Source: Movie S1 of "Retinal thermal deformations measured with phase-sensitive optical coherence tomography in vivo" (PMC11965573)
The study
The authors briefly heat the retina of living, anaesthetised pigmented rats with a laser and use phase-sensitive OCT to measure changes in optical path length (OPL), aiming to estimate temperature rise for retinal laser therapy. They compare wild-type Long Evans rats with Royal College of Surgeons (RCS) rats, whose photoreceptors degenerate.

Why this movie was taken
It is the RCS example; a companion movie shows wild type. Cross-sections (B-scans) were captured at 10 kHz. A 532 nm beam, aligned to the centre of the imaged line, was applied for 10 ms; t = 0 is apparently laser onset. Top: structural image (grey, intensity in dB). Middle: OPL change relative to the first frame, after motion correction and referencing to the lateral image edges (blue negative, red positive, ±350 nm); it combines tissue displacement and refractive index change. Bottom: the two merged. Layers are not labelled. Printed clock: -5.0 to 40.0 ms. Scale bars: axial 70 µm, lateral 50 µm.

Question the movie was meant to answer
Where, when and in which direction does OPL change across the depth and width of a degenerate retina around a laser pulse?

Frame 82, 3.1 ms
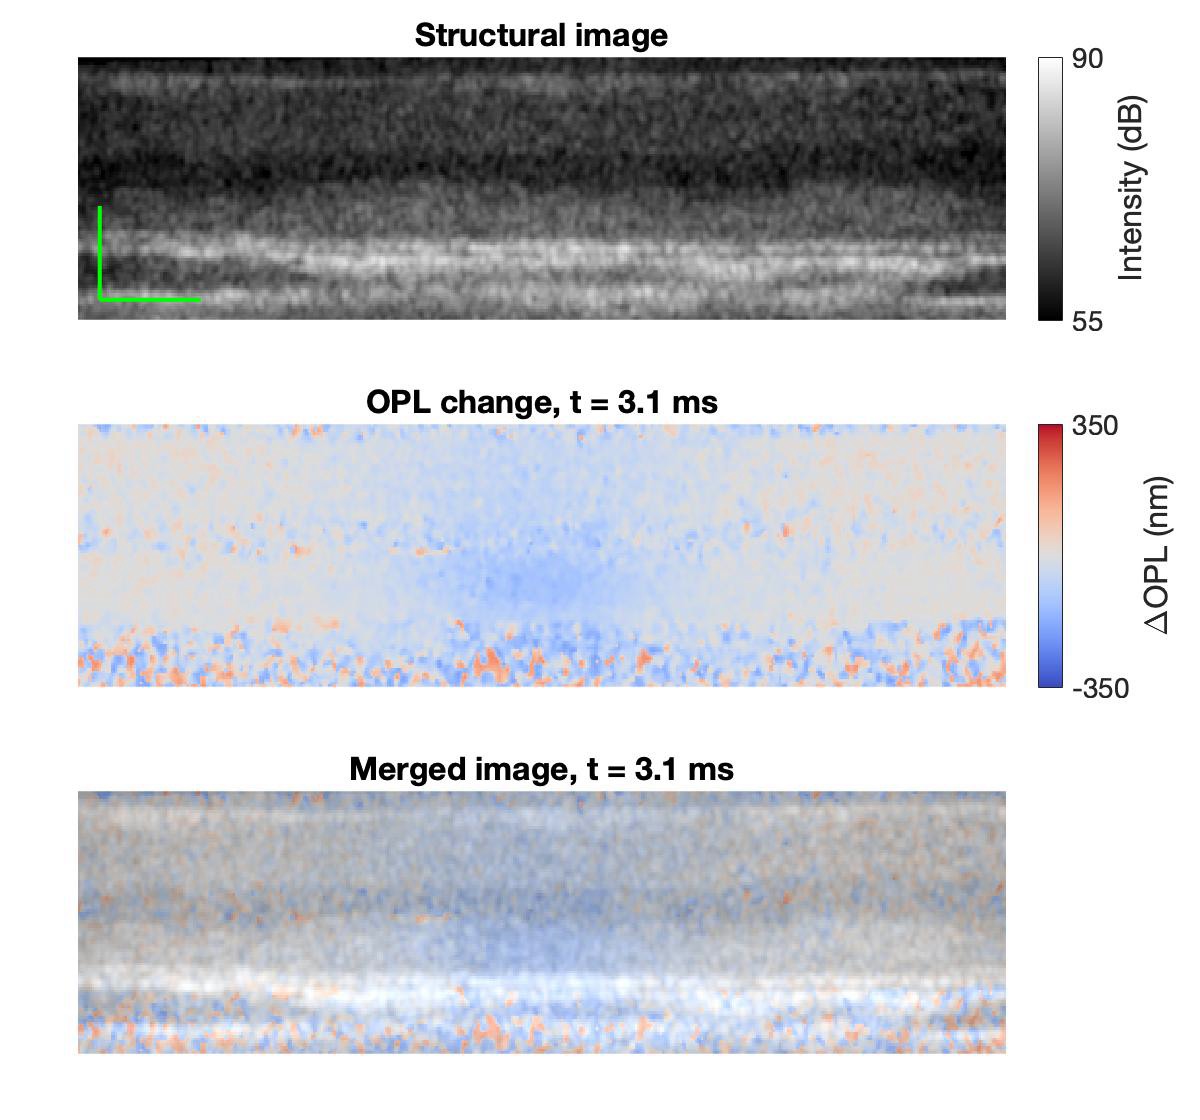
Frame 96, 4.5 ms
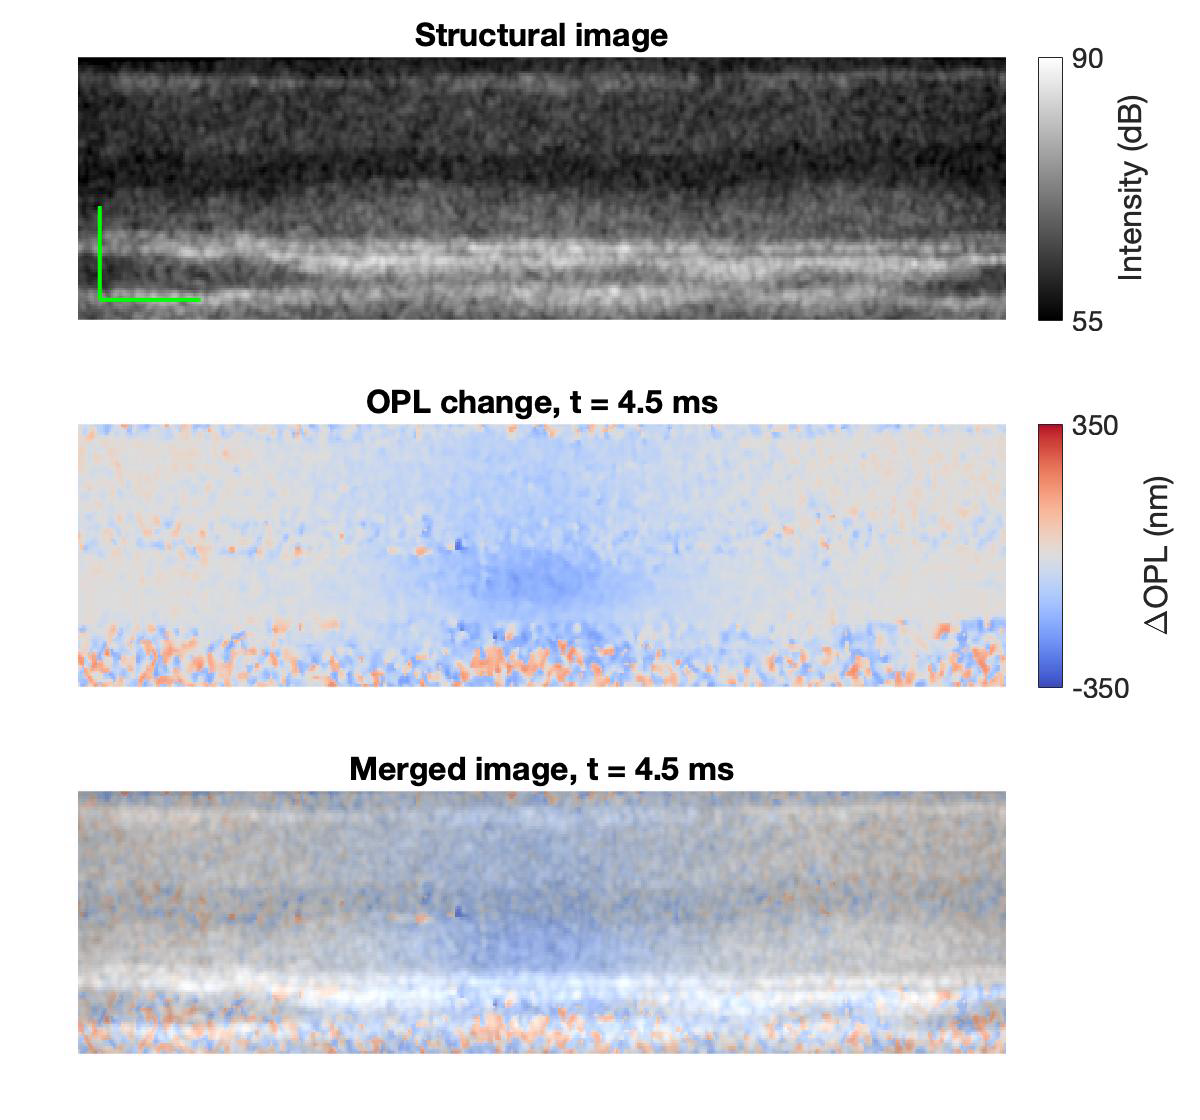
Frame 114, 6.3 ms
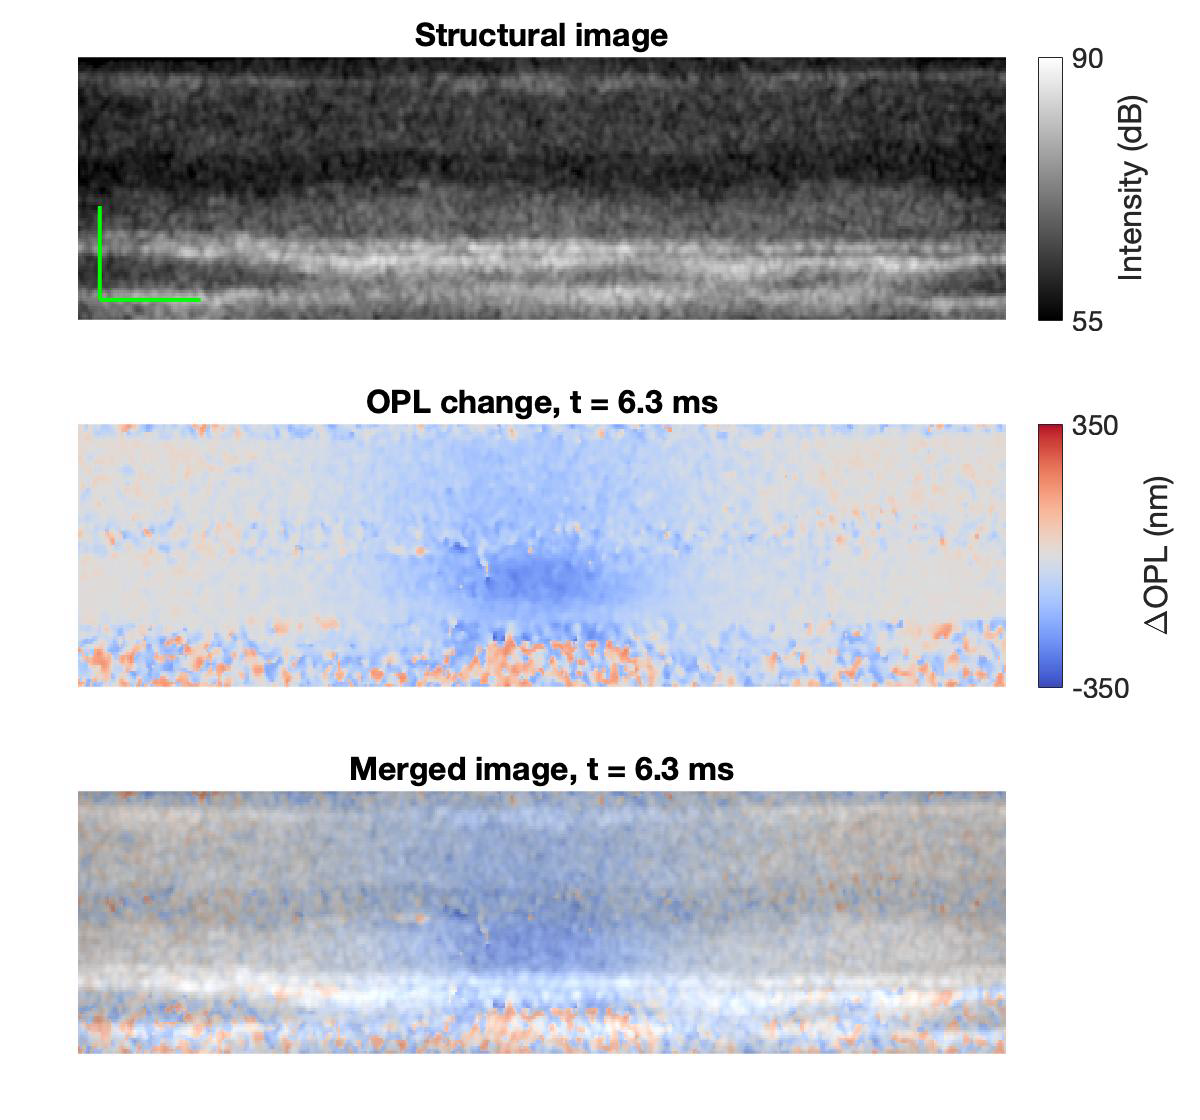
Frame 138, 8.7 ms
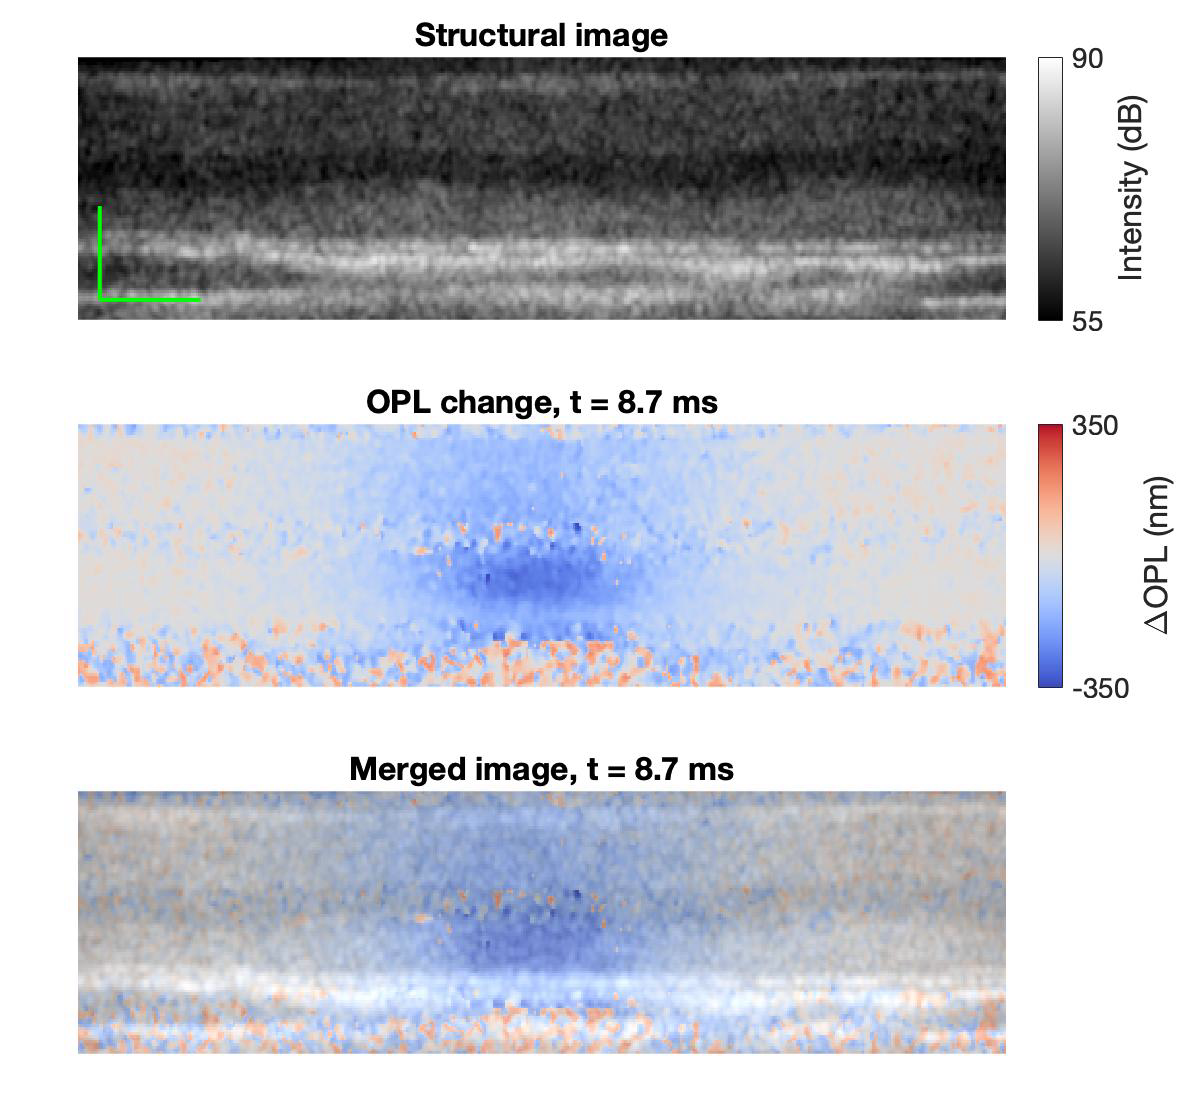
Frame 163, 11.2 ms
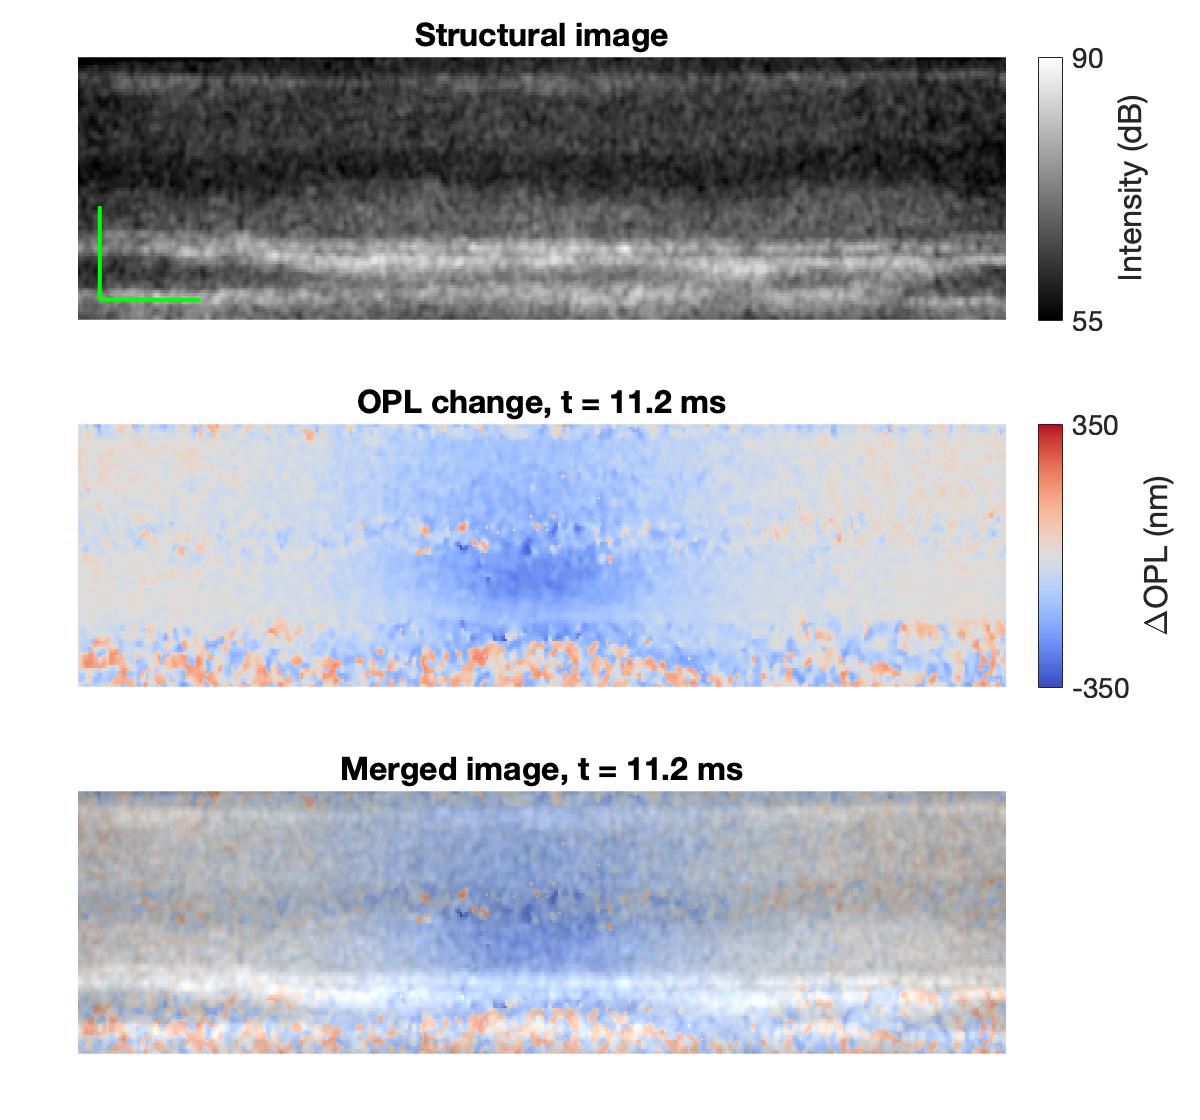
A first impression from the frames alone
The pigmented band looks like a trough between two strongly responding zones. Seen in frames: during heating, strong negative OPL fills the middle of the debris zone, a paler strip lies at the inner pigmented band, and very negative pixels reappear at the outer edge of the pigmented bands, just before the sign flip. My notes put the debris zone near 290 nm and the inner pigmented band near 180 nm at the peak. If the flip is phase wrapping, tissue beneath the band has shifted by more than about 200 nm, so the depth profile has two maxima. Established knowledge: index loss accumulates with depth, while displacement depends on where tissue is anchored. Inference: the inner maximum may be mostly displacement and the outer one accumulated index loss, with the RPE/Bruch's complex moving least because it is stiff or anchored. This would mean the layer absorbing most light is not where OPL change is largest.

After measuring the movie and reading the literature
Heated retina moves most above its pigment layer
When a laser warms a degenerate rat retina, the optical shift is largest in the debris layer above the pigmented cells and about 40% smaller at the pigmented layer, which the paper already plots; a second strong zone underneath is not established, because its dark pixels are largely noise at the edge of the phase-unwrapped region.

A laser pulse that heats the pigmented layers shortens the optical path to the retina above them. The first reader saw two strong zones with a trough at the pigmented band. The inner zone and the paler band are real. The second zone was tested and is not established. A low-power repeat, which would settle it, does not exist.

Decoding colours to nanometres gives, on the beam axis at the end of the pulse, -291 nm in the middle of the debris zone and about -182 nm at the inner bright band. The debris zone is deeper in 104 of 104 frames and 70 of 70 columns; wild type gives 104 of 104 and 50 of 50. Bright static scatter is not the main reason: about 70% of the fall is complete where the bright band only begins.

Beneath the inner band the picture misleads. The darkest pixels sit where scatter between pixels jumps from 13 to 82 nm, and none beyond -215 nm occurs below row 108 in any column. The map is therefore unwrapped above a fixed line and wrapped below it, so similar phases look dark blue above and can turn red below. Wrapping contributes to the sign flip, but that flip does not show a shift larger than the band's.

The outer part is deeper than the inner band in 7 of 14 lateral bins at the peak, against 8 of 14 long after heating, and deeper than the debris zone in none. Before wrapping matters, at 3-4 ms, the profile falls from -140 to -70 nm.

Some results lean the other way. A wrap-tolerant fit puts the outer part 18 nm deeper at the peak and 28 nm deeper just after, with a similar sign in wild type; the intervals include zero, and unheated drift is as large. Just below the line, 7 of 14 bins read deeper than the debris zone, but 10 of 14 do so unheated. A small rebound, or less likely a large one, cannot be excluded there.

The paper contains the solid part. Fig. S5C plots three RCS and three wild-type retinas, with every outer-segment or debris value deeper than every Bruch's value. Its wild-type model has displacement peaking above the RPE and falling below, with no separate Bruch's layer. The displacement explanation rests on that model, not on the movie; anchoring at Bruch's membrane is untested. Limited searches found no printed second maximum under the RPE.

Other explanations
1. A small, delayed real rebound beneath the RPE from index loss in warmed choroid. For: outer minus inner goes from +26 nm (1-2 ms) to -28 (10.5-11.5 ms) and back to +14 (14-16 ms); WT gives -32 and -34 nm at 10.5-13 ms. Against: those late intervals include zero; unheated drift reaches +46 nm; bins split 7/14 and 9/14. About 15%.
2. A large second maximum, truly wrapped, as first proposed. Against: early profiles fall monotonically; 0 of 14 outer bins exceed the debris zone at peak; fit below the line is -120 nm (-235 to -64). For: that interval includes values beyond -210 nm, and 7 of 14 bins below the line read deeper modulo the wrap. About 5%.
3. Pale strip only from bright static scatter. Against: most of the fall precedes the bright band. It may add slightly. About 5%.
4. Choroidal flow or decorrelation. For: accumulated phase off axis drifts up to +500 nm by 40 ms. It explains much of the scatter and, with wrapping, the red/blue mix; it complements rather than competes with the best explanation.

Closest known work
PMC11965573 (source; opened): nearest. Same inner maximum and lower BrM value in both strains and a model of its cause. What it leaves unsaid is only whether the sub-RPE zone rises again; my test does not establish that, so nothing firm is new. PMC4894600 (opened by passages): submicrometre displacement maps of neural retina during photocoagulation in ex vivo pig retina; cites Mueller et al. for phase-sensitive OCT; no profile across the RPE/Bruch's complex in the passages read. PMC7019183 (not opened, abstract): speckle-variance OCT for selective retina therapy. PMC13677722 (not opened, abstract): phase-OCT displacement errors in speckle near strain discontinuities, a relevant caution.

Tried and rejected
Plain medians across columns below row 108: meaningless because values wrap at about +/-210 nm. Circular-mean phase unwrapped through time: spurious cycles below row 108. Frame-to-frame accumulation: off-axis drift up to +500 nm. Adopted: lateral-template fit with column-block bootstrap, pre-pulse null (-10 to +5 nm) and injection control, plus counts over frames, columns and bins. The injection is a noiseless phase rotation, so it tests wrap handling, not laser-induced decorrelation. The fit and the bin count differ in the outer rows at 9-10 ms (-18 against a median of -6 nm); both are compatible with zero. First decoders failed.

